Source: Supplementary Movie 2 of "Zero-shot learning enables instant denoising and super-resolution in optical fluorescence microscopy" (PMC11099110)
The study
The authors develop ZS-DeconvNet, a neural network for denoising and deconvolving fluorescence images that is trained on the noisy images themselves, without separate high-quality reference images. They test it on several microscopes and specimens.

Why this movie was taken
It is part of the work on light-sensitive processes, filmed at low light. A COS-7 cell was filmed live after being placed on a coverslip. Cyan is F-actin (Lifeact-mEmerald); yellow is myosin IIA (mCherry-tagged in the main text, Halo-JF549 in the supplementary table). Left panel: unprocessed images, labelled "Wide-field" although the paper lists TIRF, which mainly shows fluorescence close to the coverslip. Right panel: the same images after ZS-DeconvNet. Later frames have an inset in each panel, apparently an enlarged region. There are 110 time points, 5 s apart, and the printed clock runs from 0 to 9.08 min; whether zero is the moment of contact is not stated. Scale bar 3 µm.

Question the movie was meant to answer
What do the cell outline, F-actin and myosin IIA do over time after the cell is placed on a coverslip, and how do the unprocessed and processed images compare?

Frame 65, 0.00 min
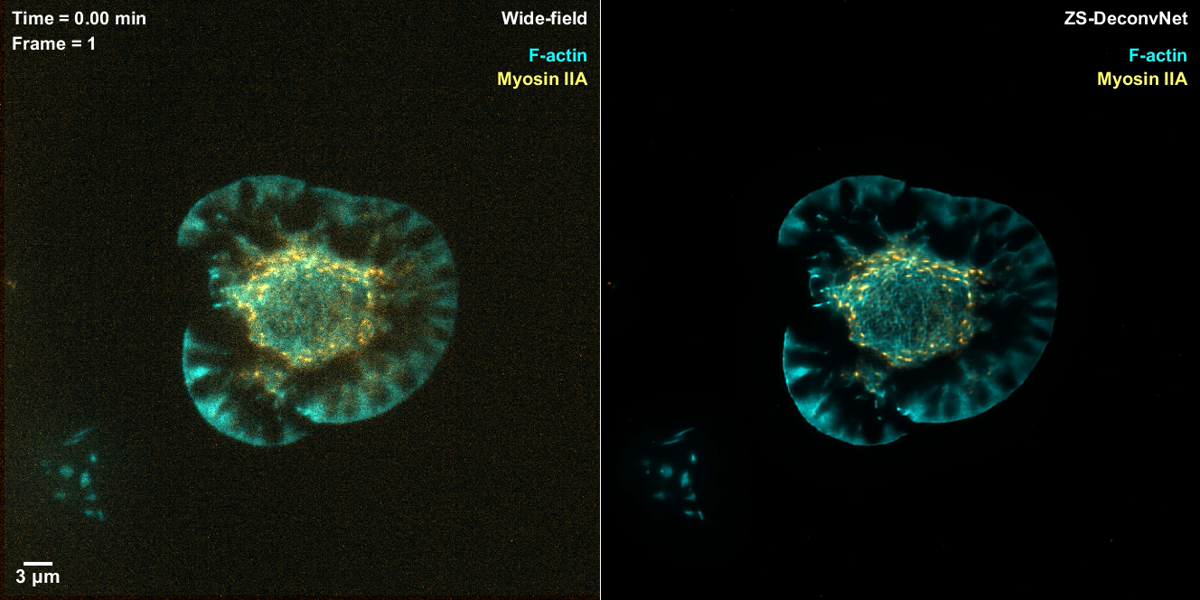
This cell is spreading, or has recently spread, over glass using two linked actin systems. In spreading cells generally, Arp2/3-branched actin polymerizes against the membrane of a thin lamellipodium and pushes the edge outward, while integrin adhesions grip the glass. Behind it, myosin II filaments pull on actin, drawing the network inward. Which myosin is seen matters. The paper calls this a COS-7 cell, but the movie's title card says U2OS. COS-7 cells have no detectable myosin IIA of their own, express IIB, and spread less when given IIA (PMC2797395). If this is COS-7, the marker is added motor and any IIB is unlabelled.

At the start of the clock the cell is already about 29 µm across, so contact came earlier. Lifeact marks a broad, fan-like F-actin rim with radial ribs, interrupted by a deep gap on one flank and smaller notches at the base and top, so protrusion is organized in separate lobes. Myosin IIA is nearly absent from the rim and concentrates as short puncta, probably filaments or small stacks, in a ring around a central actin meshwork, clearest after processing. The dim zone between them may hold sparse actin or membrane lifted out of the TIRF field. Short actin spikes in the flank gap could be retraction fibres or adhesion-anchored bundles. The isolated actin patches nearby probably belong to another cell's contacts.

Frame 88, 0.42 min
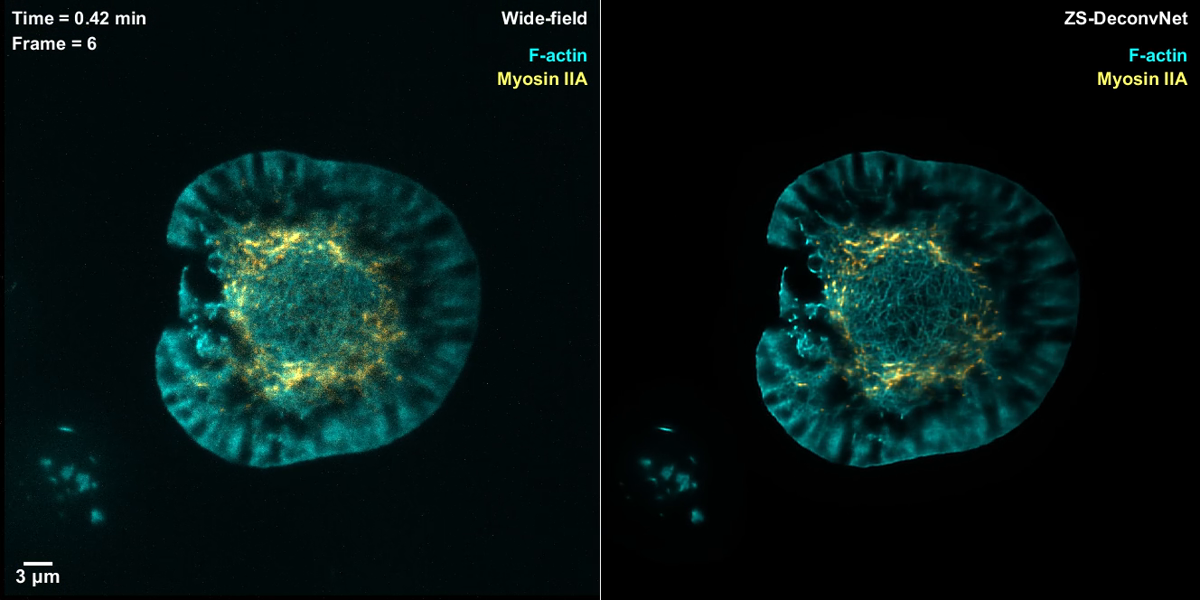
The cell is in a fast, nearly isotropic spreading phase, with edge assembly clearly outrunning inward pull. In 25 s it widens from about 29 to 34 µm, and most of the edge advances 2.5 to 3 µm, a little over 6 µm/min, which is compatible with actin-driven lamellipodia. In spreading fibroblasts such a continuous, uniform phase goes with very low traction force (PMC2581916). The notches at the base and top have sealed, so neighbouring lobes have joined into one continuous F-actin rim. The flank gap persists, but a crescent of F-actin and small clusters now sit inside it, probably new contacts from membrane settling onto the glass there.

Myosin IIA remains behind the rim, yet its ring has widened along with the central actin meshwork and loosened into broader, patchier clusters. Contraction is therefore not closing the ring; probably new filaments assemble farther out, or more of the ventral cortex enters the TIRF field. The narrowing of the dim zone in places fits either. Brightness cannot be compared directly, as the background changed too.

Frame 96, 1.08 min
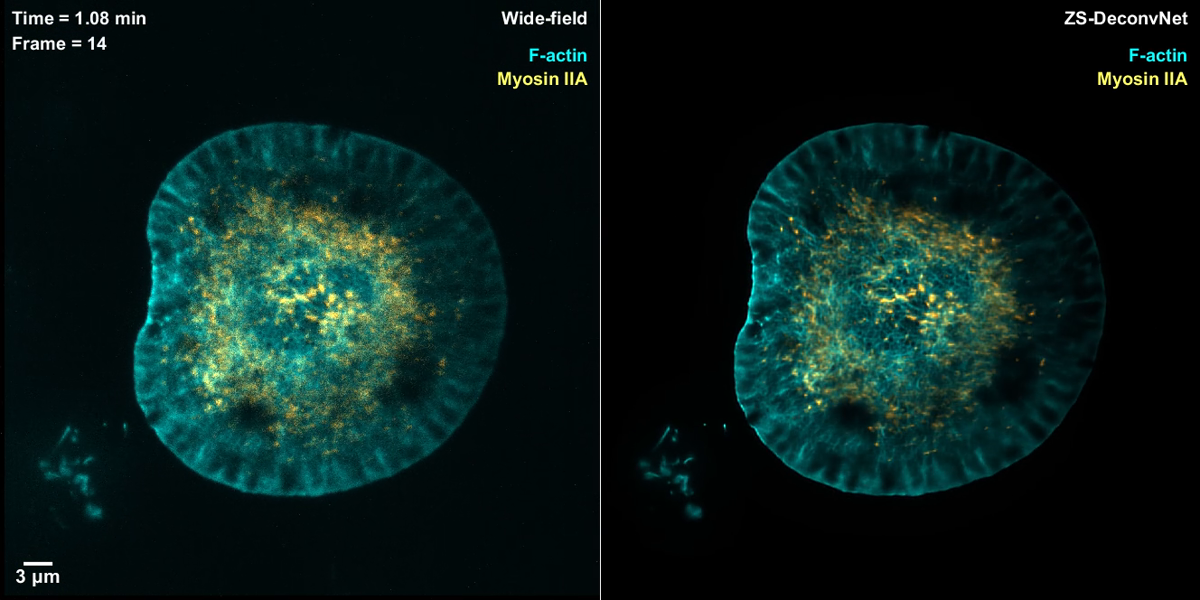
The cell keeps spreading and closes its last gap, while myosin IIA moves into regions that earlier held only actin. It widens from about 34 to 41 µm in 40 s, so most of the edge now advances near 4.5 µm/min, somewhat slower than before. The crescent in the flank gap joins the upper lobe first, by about 0.6 min. Seconds later a thin, bowed F-actin edge bridges it to the lower lobe, enclosing an actin-poor pocket that shrinks and has nearly vanished by about 1.1 min. A shallow concavity edged with dense F-actin remains. This supports the earlier idea that membrane was settling there. The bridging edge could be rapidly assembling actin or a tensed bundle.

Myosin IIA puncta appear singly inside the central meshwork, then multiply and enlarge into bright clusters. Because the ring broadens outward meanwhile, they probably assembled there or entered the TIRF field, rather than arriving by ring closure. As the clusters grow, the even meshwork becomes patchy, perhaps because myosin is gathering its filaments. Farther out, myosin fills most of the dim zone and scattered puncta approach the narrowing F-actin rim, consistent with a contractile lamella forming behind the protruding edge.

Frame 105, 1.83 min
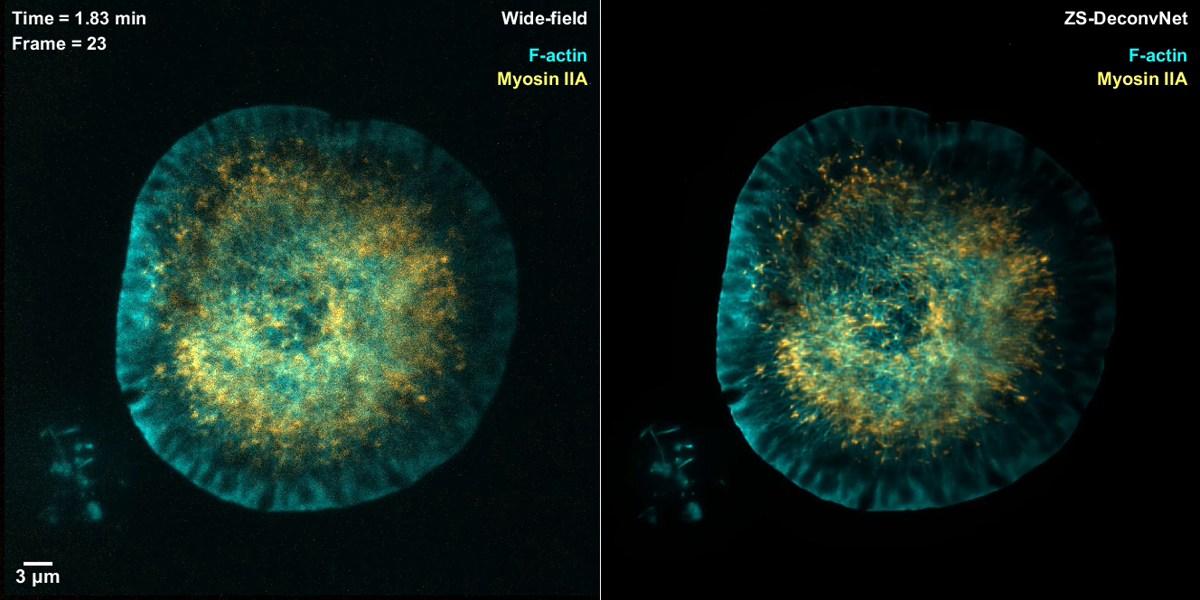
The cell is filling in its last concavity and rounding up its outline, while protrusion slows elsewhere. In 45 s it widens only from about 41 to 44 µm, so most of the edge now advances at roughly 2 µm/min. The former gap moves out about 3 µm, and its thin, dense F-actin edge broadens into a bright patch, then a ribbed rim like its neighbours'. This favours rapid assembly over a tensed bundle there. A small notch at the top, where the rim had briefly been continuous, widens again, probably because protrusion lags locally.

Myosin IIA puncta follow outward, partly as radial streaks, filling the dark patches near the base and narrowing the myosin-poor rim. The myosin front advances about 3 µm, roughly twice as far as the edge, so it is catching up; probably new filaments assemble farther out as the lamella matures. The central clusters, by contrast, spread apart and thin out around a small myosin-poor core of F-actin mesh, so the earlier gathering was transient. They may be disassembling or leaving the TIRF field, although increased haze also hides fine puncta.

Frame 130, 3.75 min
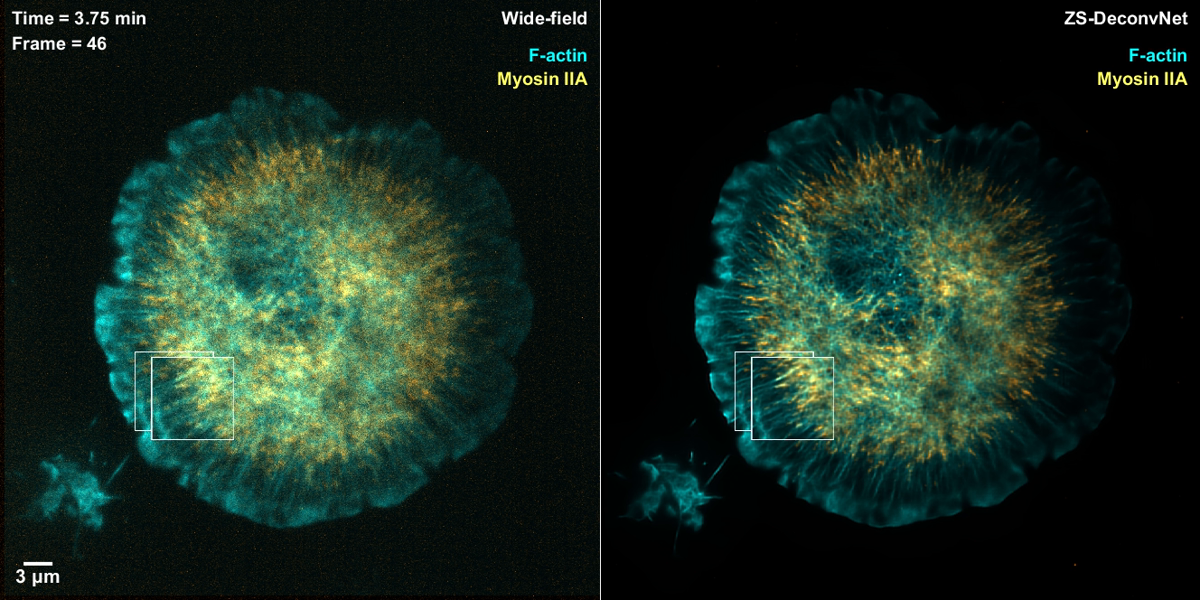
The cell is moving from fast spreading to slower, locally independent protrusion, while its contractile network gains radial order. It widens only from about 44 to 46 µm in almost two minutes, so most of the edge advances near 0.6 µm/min. The smooth F-actin rim breaks into lobes, first beside the top notch and then around the whole outline, as clefts lag between advancing segments. Probably Arp2/3-driven assembly now fluctuates locally against rising membrane tension and inward pull; partial ruffling is also possible.

Thin F-actin fibres now run inward from the rim, and myosin IIA changes from scattered puncta to streaks aligned with them. Myosin filaments are probably loading onto bundles anchored by young adhesions, which are not labelled; no clear circumferential arcs have formed. The myosin-poor central mesh enlarges off-centre, through local disassembly or lifting from the TIRF field. The nearby actin patches merge into a spiky footprint, supporting a second cell making contact.

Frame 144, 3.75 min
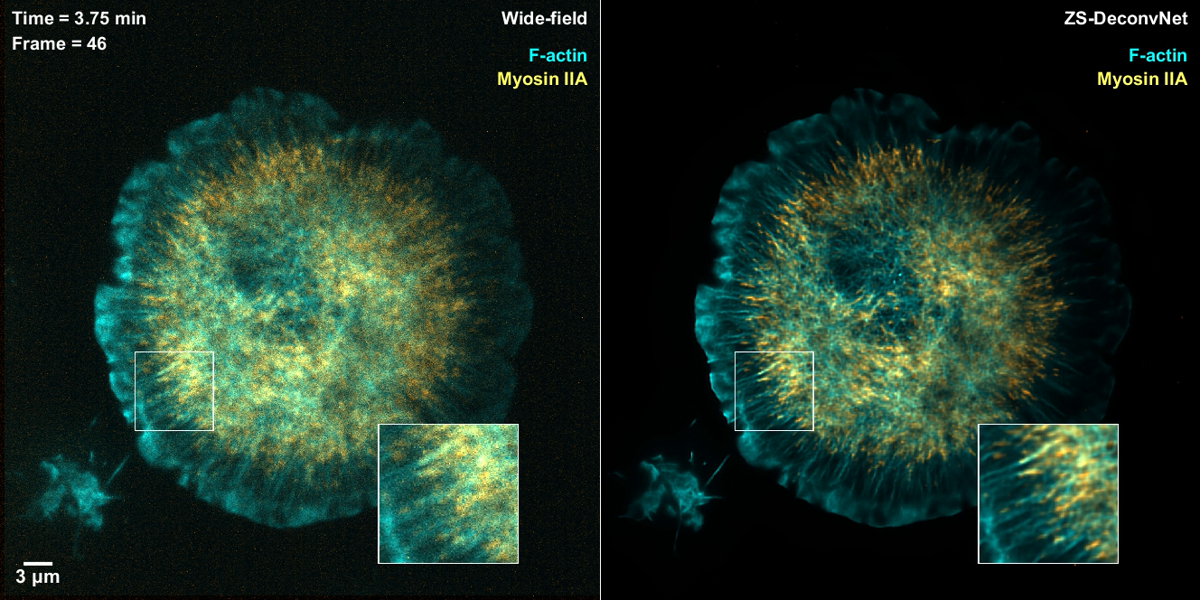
The cell does not change here: the clock stays at 3.75 min while one region is enlarged, so nothing can be said about movement or rates.

The enlarged region, about 8 µm wide, covers the transition from F-actin rim to contractile lamella. Thin, nearly parallel F-actin fibres run inward from the rim, and myosin IIA begins only on their inner parts, as streaks lying along the same direction. This supports myosin loading onto existing radial bundles. The outer fibre segments carry little myosin, perhaps because they are newly assembled and filaments have not yet built up on them. Many streaks are around 1 µm long, whereas a single myosin II filament is known to be about 0.3 µm, so each is probably several filaments in a row or stack. The unprocessed image shows the same overall arrangement, but noise and blur merge neighbouring fibres and streaks, so the finest separations rest on the processed view.

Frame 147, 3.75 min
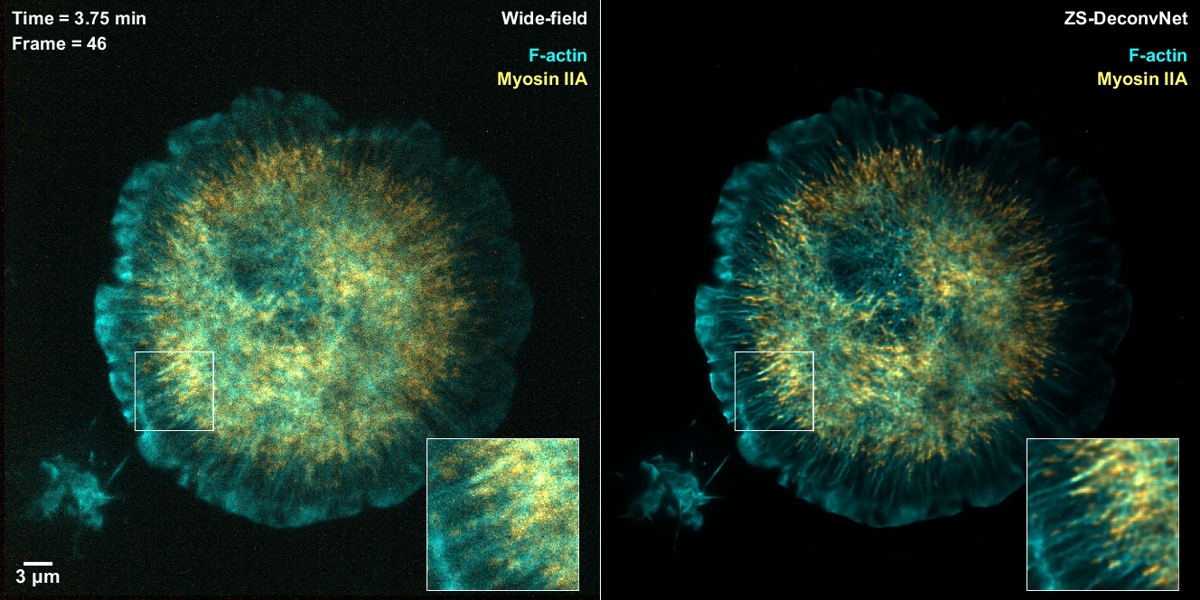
The cell does not change here, because the clock is still held at 3.75 min and only the enlarged view is repositioned, so neither protrusion nor myosin flow can be judged.

The held moment does show that the front is not uniform around the cell. The F-actin rim is bright on the flank facing the small neighbouring footprint and much dimmer on the opposite flank. Myosin IIA stops about 6 µm behind the edge on the bright flank but about 8 µm behind it on the dim one, with the base in between. The dim flank may have a sparser actin network or a margin lifted slightly off the glass, although uneven TIRF illumination could lower its brightness too. The wider myosin-poor band there suggests that the boundary between protrusive rim and contractile lamella is set locally, perhaps because myosin filaments build up later where actin is sparser. The band lacks only IIA: in other spreading cells myosin IIB sits ahead of IIA (PMC2797395), and any IIB is unseen here.

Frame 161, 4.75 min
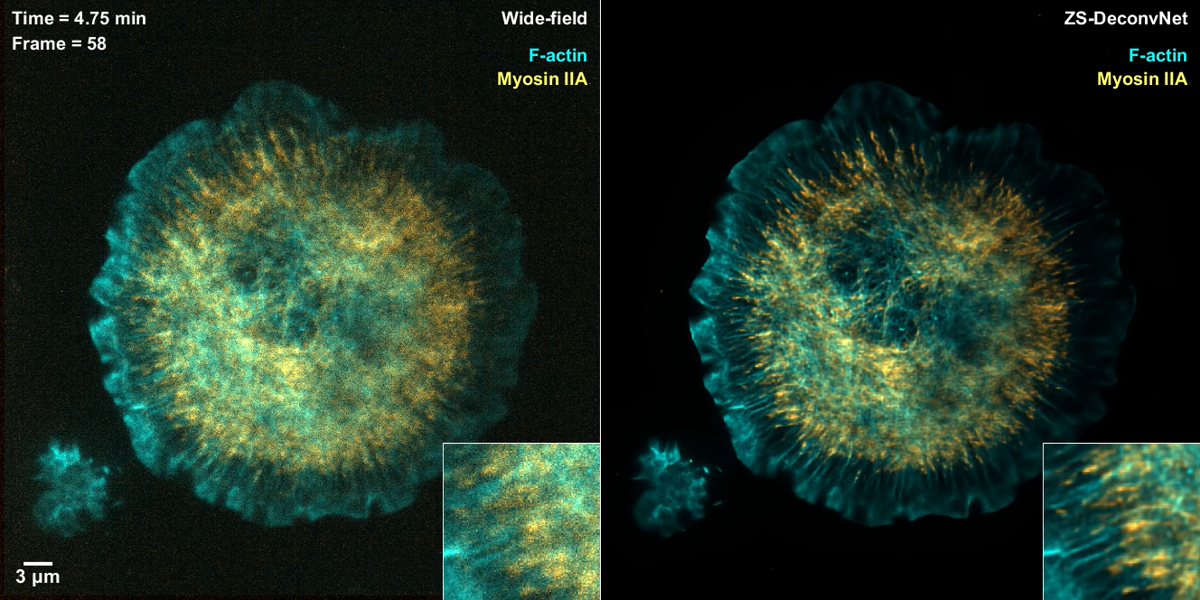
The cell now barely spreads while its lamella catches up with the edge. It stays close to 46 µm wide for a minute, with an average edge speed of only about 0.2 µm/min, and protrusion is local: the top lobe bulges out while clefts beside it on the brighter flank fill in. New clefts mark the base, so edge assembly is still fluctuating.

Myosin IIA advances faster than the edge on the dim flank and brightens there, narrowing the myosin-poor rim from about 8 to 7 µm, closer to the width on the bright flank. Around the top, its streaks lengthen and align along the radial F-actin fibres, probably as filaments assemble on bundles already under tension. Brief, bright actin bundles also form in the rim near the neighbouring cell.

Centrally, another myosin-poor patch opens and a small round actin-poor hole appears within the first, through disassembly, contractile clearing or local lifting from the glass. The neighbouring footprint loses its long spikes and becomes a compact lobed patch, consistent with early spreading.

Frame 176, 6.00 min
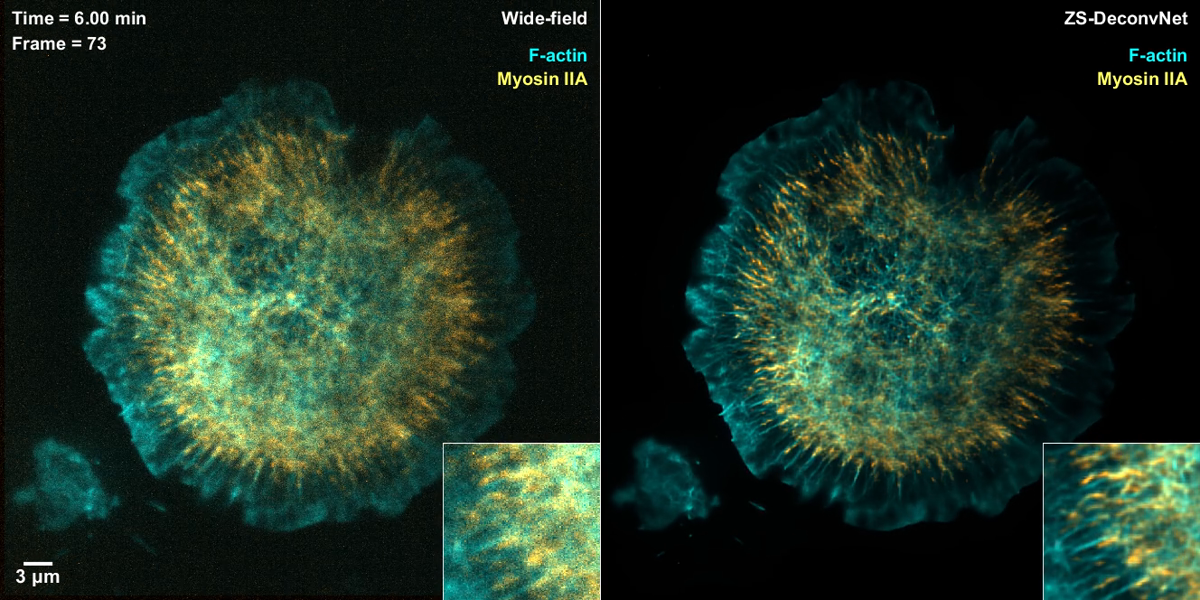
The cell has stopped net spreading, and one sector of its margin now gives way: the width stays near 47 µm while the notch beside the top lobe becomes a gap about 6 µm deep, reaching through the F-actin rim to the lamella. The sector fades gradually from about 5.0 min. Its rim loses half its F-actin signal by about 5.4 min and the lamella behind it by about 5.9 min. The signal dims in place more than an edge sweeps inward, which favours membrane lifting out of the TIRF field or actin disassembling there. Myosin IIA streaks flank the gap, so contraction could still have pulled a weakly adhering sector off the glass.

Elsewhere, myosin IIA streaks sharpen into a radial fringe, probably as filaments build up on tensed bundles. Centrally, bright actin knots gather between the myosin-poor patches and the round hole becomes less distinct, but myosin itself stays low there, at roughly half the surrounding lamella, so the clearings persist.

The neighbouring footprint briefly forms a dense actin band, then broadens into a smoother sheet, supporting the idea of early spreading.

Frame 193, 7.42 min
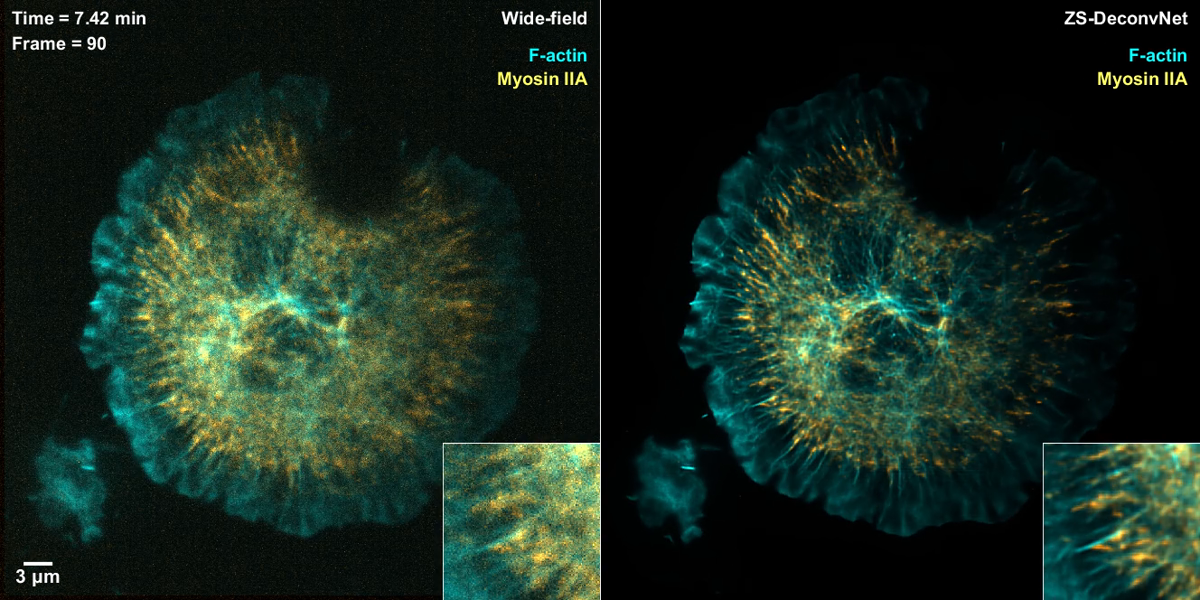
The cell has reached a standstill around most of its margin, near 47 µm wide, while loss of contact takes over in one sector and actin condenses in the centre. The gap beside the top lobe widens from about 4 to 12 µm and its floor moves about 4.5 µm farther inward, removing the myosin streaks that flanked it. Its inner border grades over 1 to 2 µm, while the ordinary edge is sharp, and it lacks a dense concave F-actin bundle, so membrane lifting out of the TIRF field seems likelier than a taut edge retracting. Short actin stubs linger where the old margin was, perhaps last attached tips or retraction fibres. On the nearby dim flank, myosin IIA falls by about a quarter relative to the opposite flank in the unprocessed image, while F-actin hardly changes. That suggests local loss of myosin filaments more than lifting, which should dim both; processing exaggerates it into sparse streaks.

Centrally, scattered actin knots join within about 30 s into a branched arc some 12 µm long, with myosin-poor patches on either side. Myosin gathers beside parts of the arc, so it is probably pulling mesh filaments together. Lobes on the opposite margin still rise and fall.

The neighbouring footprint stops growing, shrinks slightly and briefly puts out thin spikes.

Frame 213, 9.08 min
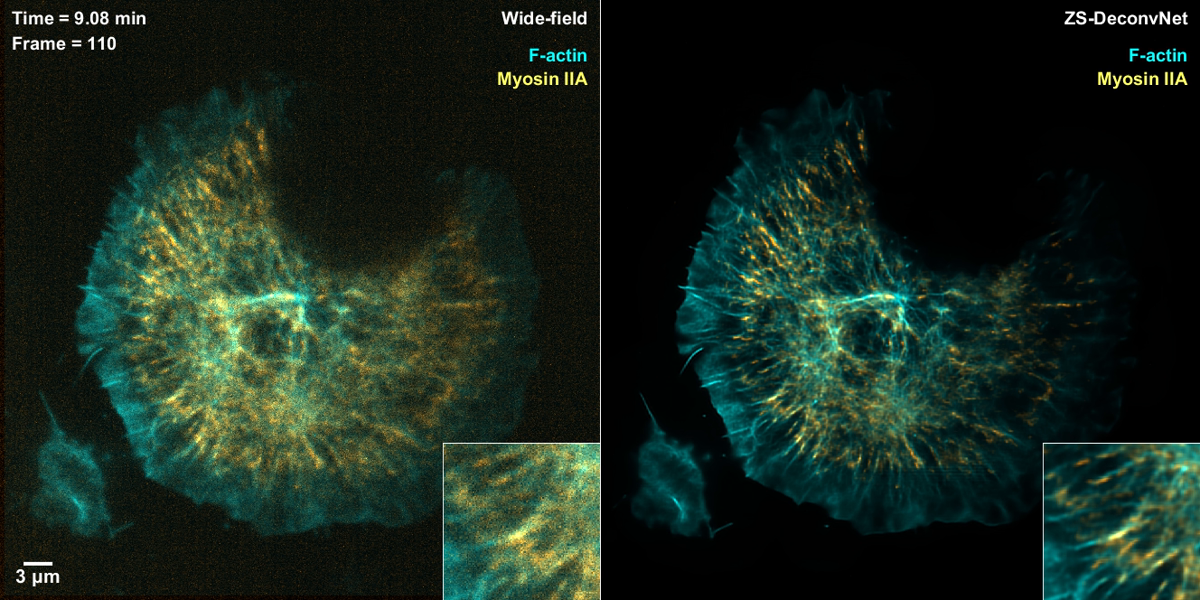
The cell holds its overall width near 48 µm, but its ground contact keeps failing in one sector. The gap widens from about 12 to 17 µm and deepens by nearly 6 µm at a steady 3.5 µm/min, ending about 3 µm from the central actin structure. Its border stays hazy, so progressive lifting from the glass still fits, although fibres now running along one side suggest tension too. On the dim flank, myosin IIA in the unprocessed image stops falling and recovers slightly relative to the opposite flank, and F-actin holds steady, so contact loss has not spread across that flank; the very sparse streaks left by processing overstate the change.

Centrally, the branched arc loses its far arm while the rest straightens into a dense F-actin bar, and the myosin-poor patch below it rounds down from about 9 to 6 µm, rimmed by actin and myosin. Myosin is probably compacting this network. Puncta partly refill the patch above.

On the opposite margin, lobes flatten and thin actin spikes appear after about 8.4 min, probably filopodia or bundles left as ruffling subsides. The neighbouring cell grows a spike about 5 µm long.

